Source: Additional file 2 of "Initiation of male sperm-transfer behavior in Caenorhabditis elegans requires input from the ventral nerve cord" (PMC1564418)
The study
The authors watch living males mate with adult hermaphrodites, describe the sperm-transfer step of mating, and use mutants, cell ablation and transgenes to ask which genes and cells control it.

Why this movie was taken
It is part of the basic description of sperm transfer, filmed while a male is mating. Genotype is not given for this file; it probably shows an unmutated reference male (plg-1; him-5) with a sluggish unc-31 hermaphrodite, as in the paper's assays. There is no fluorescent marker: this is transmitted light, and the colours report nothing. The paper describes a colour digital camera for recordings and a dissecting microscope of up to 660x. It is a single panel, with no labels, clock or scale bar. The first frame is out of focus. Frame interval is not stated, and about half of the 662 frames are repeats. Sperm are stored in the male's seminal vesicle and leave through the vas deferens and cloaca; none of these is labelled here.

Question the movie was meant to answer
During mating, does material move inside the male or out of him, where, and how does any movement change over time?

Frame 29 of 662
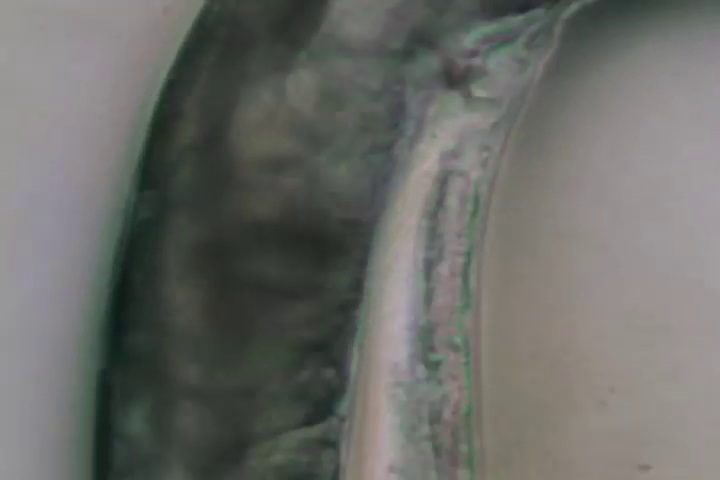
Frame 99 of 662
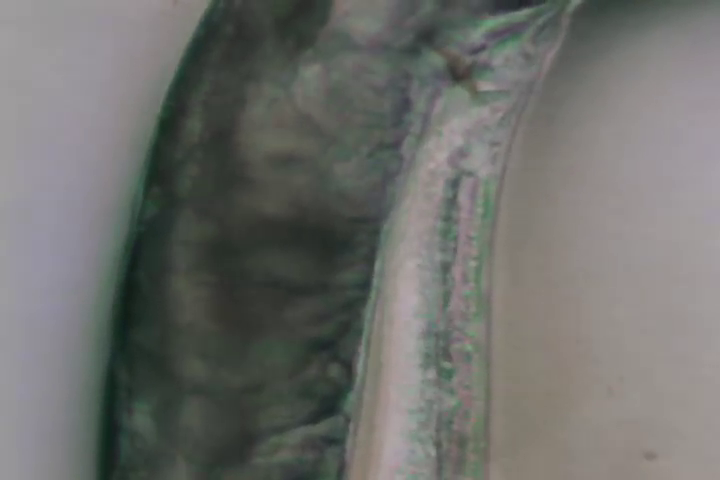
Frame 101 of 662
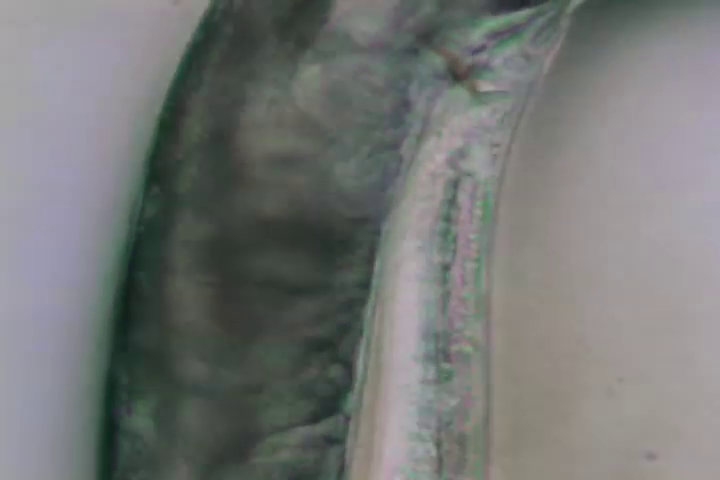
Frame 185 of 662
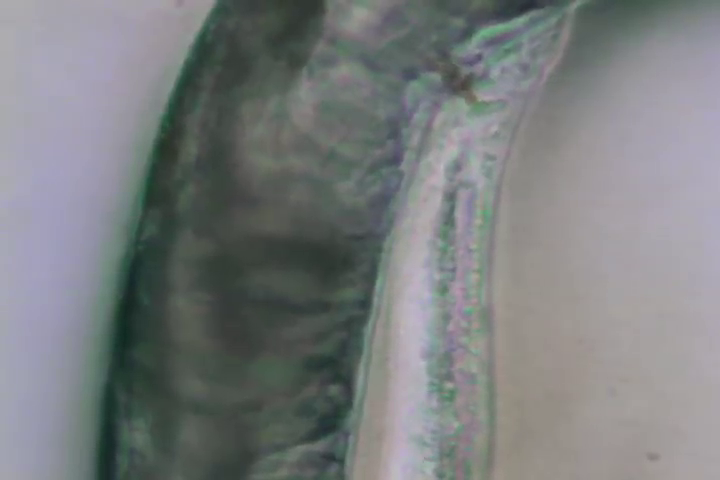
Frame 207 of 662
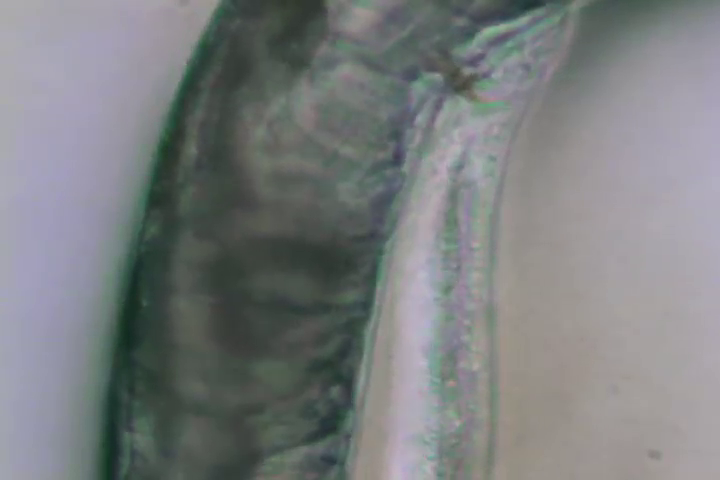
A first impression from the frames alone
Gut bunching follows the start of flow and peaks after the visible duct has cleared. Seen: the front is already advancing while the neighbouring gut is nearly still. Gut tissue then slides tailward, is most bunched near frame 121, after the strip looks clear (about 117), and lengthens again by about 157. Known (from my earlier notes): intestinal shape change accompanies sperm movement, with straightening at release (PMC5295609). Inference: visible gut shortening cannot start this advance. It may help the last push or finish release of material held beyond the visible strip, or it may be a passive result of body or spicule muscle contraction.

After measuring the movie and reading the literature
Male gut shortens as sperm rush out
In one mating worm, the rear gut lengthened while sperm crept down the duct, shortened at about the time the sperm sped up, and was most bunched just after the visible duct had cleared.

What is missing comes first: the cause was not tested, and neither of the two other movies could test repeatability (0 of 2). All numbers come from one male.

While a male worm transfers sperm, his gut lies beside the duct carrying them. The first reader saw that gut bunch after flow had begun and peak after the visible duct had cleared. I tracked gut landmarks, the sperm front and a control distance on the hermaphrodite.

The observation holds, for one event. A granular front creeps tailward at about 2 px/frame, reaches about 10 px/frame near frames 89-93, streams to about 115, and leaves a clear strip by about 117. Gut length falls from 238 px at frame 81 to 213 px at 125 and recovers to 233 px by 157; the headward segment shortens 16%. The control stays within about 1 px. This is tissue movement, not drift.

Several results qualify the reading. The gut was not still: it lengthened about 9% over frames 29-81 as the front crept, though a focus step lies within that interval. Shortening begins around 81-83, at about the time the front accelerates; the data do not resolve which comes first. Flow began out of view with the gut already short, so the claim that shortening cannot start the advance goes beyond the movie. From about frame 111 the whole male bows away from the hermaphrodite, peaking with the bunching, so passive compression may explain part of it.

A second local bunching (about 325-350, 13% of the headward segment) follows with little visible flow or bowing, but the neighbouring segment stretched, so total length fell only about 3%. Of two marked bunchings, one accompanied fast flow. Other, slower length changes occur at 227-317, 443-467 and 595-637 without a simple link to flow. A fixed order is therefore not shown.

The source paper does not report gut shape; it says no gross change was seen at initiation except sperm exit. The phenomenon is known: LeBoeuf and Garcia describe intestinal scrunching when sperm start moving, raised intestinal-muscle calcium, and a model in which gut squeezing may support sperm movement. They report a straight lumen at release; here the gut shortens during the fast phase. What is left as new is a measured time course in one animal. My search was limited, and PMC10837012 was not read.

Judgement: real, of a known kind, modest interest. Imaging intestinal-muscle calcium with labelled sperm and body length in many males would separate active squeeze from passive compression.

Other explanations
(a) Passive compression by whole-body movement (backward push, dorsal bend or body contraction), about 30%. FOR: duct, gut and cuticle shift dorsally together at 111-129; spicule-hermaphrodite distance also changes by 5 px; dorsal tail bending after insertion is known (PMC2715377). AGAINST: step 1 comes with only about 2 px of bowing, and the second bunching with little. Longitudinal body-wall shortening was not measurable, as the cuticle lacks axial landmarks. (b) Shortening helps drive fast release, about 10%. FOR: step 1 coincides with acceleration. AGAINST: 1 event, order unresolved, and in the second bunching no fast flow was seen. (c) Focus or drift artefact, under 5%: control constant within 1 px in 81-125. (d) Defecation-type contraction, under 10%: accordion shape fits, but males are reported to stop defecating during mating.

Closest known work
PMC5295609 (opened), the nearest. SAME: intestinal scrunching just anterior to the posterior gut at sperm movement, and a model in which intestinal muscle squeezes the gut, possibly supporting sperm movement. DIFFERENT: described by step with a straight lumen at release; no time course of gut length against sperm front in the passages read; its Fig. 5 image was not seen. Left as new: a measured time course in 1 male, with peak bunching after visible clearance. PMC4103683 (opened): calcium in neurons, valve and sex muscles around ejaculation; no gut-length time course in passages read. PMC2715377 (opened): dorsal tail bend after insertion, supports rival a. PMC3219610 (opened): TRY-5 spurts, no gut. PMC3219595 (opened): no match for intestine or contraction. PMC10837012 (search result only, a check, not read): muscle calcium and posture in mating males, may bear on this.

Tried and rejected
Dropped on re-check: the claim that shortening begins before the front accelerates; the front positions do not resolve the order. First tracking script failed, replaced by template chaining. Pure sideways arching rejected by estimate: a bow of about 15 px over 240 px cannot give 24 px of shortening. Body thickening not claimed, because the width includes the gap between animals. Other changes in gut length without a simple link to flow: slow shortening 246.8 > 237.2 px over 227-317 while streaks of flow were still visible for most of it, a short state at 443-455 (224-226 px) that lengthens to about 234 by 467, and 234.9 > 225.3 px over 595-637. These weaken any fixed order of clearing then bunching. Faint late streaks (about 370-395, 470-500, 565-590) were not quantified. S3 gives no usable negative.

